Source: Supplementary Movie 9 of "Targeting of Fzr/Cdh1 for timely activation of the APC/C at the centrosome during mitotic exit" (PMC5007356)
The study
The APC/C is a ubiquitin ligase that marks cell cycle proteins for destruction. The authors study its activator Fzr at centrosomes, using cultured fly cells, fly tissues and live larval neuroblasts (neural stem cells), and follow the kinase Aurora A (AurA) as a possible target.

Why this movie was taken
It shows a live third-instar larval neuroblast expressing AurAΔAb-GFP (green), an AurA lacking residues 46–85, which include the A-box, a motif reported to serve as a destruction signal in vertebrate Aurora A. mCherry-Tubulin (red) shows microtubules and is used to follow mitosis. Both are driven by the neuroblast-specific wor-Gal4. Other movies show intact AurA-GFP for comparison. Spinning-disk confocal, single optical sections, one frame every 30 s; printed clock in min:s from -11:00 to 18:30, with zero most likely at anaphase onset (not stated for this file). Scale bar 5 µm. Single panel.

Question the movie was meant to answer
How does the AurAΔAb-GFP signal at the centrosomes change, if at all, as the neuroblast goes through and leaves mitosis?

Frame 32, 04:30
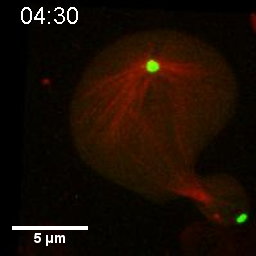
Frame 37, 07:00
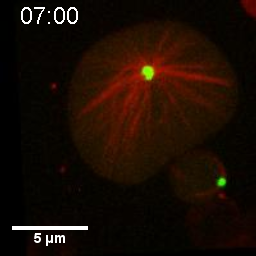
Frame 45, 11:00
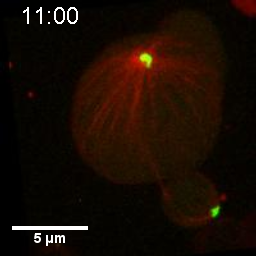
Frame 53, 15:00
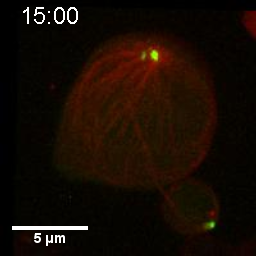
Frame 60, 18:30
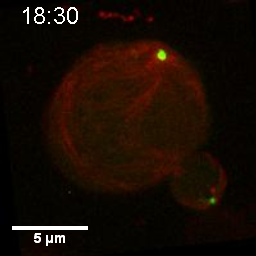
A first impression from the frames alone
The neuroblast centrosome goes from hooked to two unequal spots, and only one loses AurAΔAb-GFP. Seen: a lobed then hooked spot (07:00-10:30) resolves at 13:00 into a bright compact spot and a dimmer, irregular, more tubulin-tinted one about 0.6 µm away. The dim spot drifts off and is barely detectable by 18:30, while its neighbour stays bright. Established: in neuroblasts the mother centriole sheds pericentriolar material and leaves, while the daughter keeps its aster. Inference: AurA is lost from one centriole at a time, by a local mechanism that still works without residues 46-85. The tubulin tint may only be overlap with the fan.

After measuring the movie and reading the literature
One of two stem-cell centrosome spots loses Aurora A
After this one fly neural stem cell divides, its centrosome separates into two spots, and the altered Aurora A kinase fades from one within about five minutes while the other stays at the brightness limit of the image, which fits the known way these cells strip one of their two centrioles.

Not testable here: whether each spot holds a centriole, which is mother or daughter, whether AurA is destroyed or released, and what lies above or below the plane. There is no centriole marker and no stack.

When a fly neuroblast leaves mitosis, its one centrosome gives rise to two with different fates: one keeps its pericentriolar material and stays apical, the other is stripped and moves away. The first reader saw the AurA-deltaAb-GFP spot turn hooked, split, and fade on one side.

That is in the pixels. At 13:00 the body resolves into two spots 0.56 um apart. The dim one falls from 127 grey levels above cytoplasm to 67 at 15:30, 30-41 at 16:00-17:00, and near background by 18:30; its neighbour stays at 224-233. The neighbour is clipped, though its area holds at 53-70 px. The whole body had already shrunk before the split, so one-sided loss is shown only afterwards. The red tint is lack of green. Focus is the main worry, because the other centrosome vanishes and returns in this single-section movie.

Among five AurA cells, the split with one-sided loss is clear in two (this one and Spd2-DK), suggestive in two (fzr RNAi, control) and absent in one (Spd2-WT rescue). Spd2-DK is the best repeat: unclipped, ratio 0.92-0.98 falling to 0.19-0.24, dim partner still visible in red. Yet its red also falls and its bright spot dips to 117 before recovering. GFP-Fzr shows two similar spots at late exit.

The best reading is ordinary neuroblast biology seen through AurA: one centriole, presumably the mother, is stripped and AurA goes with its material. Mother shedding is published (PMC7433902), and the source group later reported unequal AurA on the two interphase centrosomes of fixed neuroblasts (PMC10074082). The source paper prints the doublets in Fig. 6c and 6e without comment in the figure or the passages read, and plots one apical value per cell. The split may contribute to those curves; that is inference.

The claim of a 'local mechanism that works without residues 46-85' outruns the data: one AurA-deltaAb cell shows that a spot can fade without the A-box, not how. A two-step model, shared then one-sided, is possible but weakly supported. What is left as new is a live view of one-sided loss of an A-box-deleted AurA, in one cell. Stacks with Centrobin, Asl and unsaturated GFP would decide.

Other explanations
1. Dim spot leaves the optical section, as sole cause: about 18%. For: single sections, proven drop-out of the other centrosome, cell reshaping. Against: stepwise fading over about 8 frames beside a constant neighbour, and the Spd2-DK pair with red still present. Test needed: stacks; cannot be run on these files.
2. Dim spot is a shed PCM fragment without a centriole: about 15% (overlaps with the best reading, since PCM is shed in both). For: irregular shape and two specks at frame 57. Against: discrete paired spots in Spd2-DK and GFP-Fzr. Test needed: a centriole marker; not available.
3. A-box-dependent destruction on one centriole only: about 5%. Against: the A-box is absent here, and the clear repeat is Spd2-DK. Other degrons or residual Fzr not excluded.
4. Bleaching, saturation or display: under 3% for the dim spot; saturation does hide loss in the bright spot.

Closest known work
Nearest: PMC10074082 (opened; same group, 2023). In fixed control and Spd2-WT rescue interphase neuroblasts AurA, Spd2, Cnn and gamma-tubulin are unequal between the two centrosomes while Asl is equal. Same: AurA asymmetry. It partly cuts against my best repeat, since Spd2-DK reduces Spd2 and gamma-tubulin asymmetry there (Cnn unaffected; AurA result in Spd2-DK not stated in the passage read).
PMC7433902 (opened; 2020): mother sheds MTOC activity and moves away in early interphase; no AurA time course in the passages read.
PMC5007356 (source): unlabelled doublets only.
Rebollo 2007, Rusan and Peifer 2007, Conduit and Raff 2010, Januschke 2011: cited in PMC10074082, not opened.
Left as new: the live course of the split and one-sided loss for an A-box-deleted AurA, in one cell.

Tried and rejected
Extra tubulin at the dim spot: rejected. Bleaching: rejected by the unchanged neighbour. The automated pair finder resolves the pair throughout Spd2-DK, but in control only in frame 24 (ratio 1.00), and in fzr RNAi finds no pair except faint peaks at 0.05-0.06 of the main spot in the last two frames; those two movies therefore rest on enlarged views and are counted as suggestive only. Loss from the bright spot in the main movie: not measurable, clipped. Earlier wording that the retained Spd2-DK spot 'does not dim' is withdrawn: it dips to 117 and recovers.

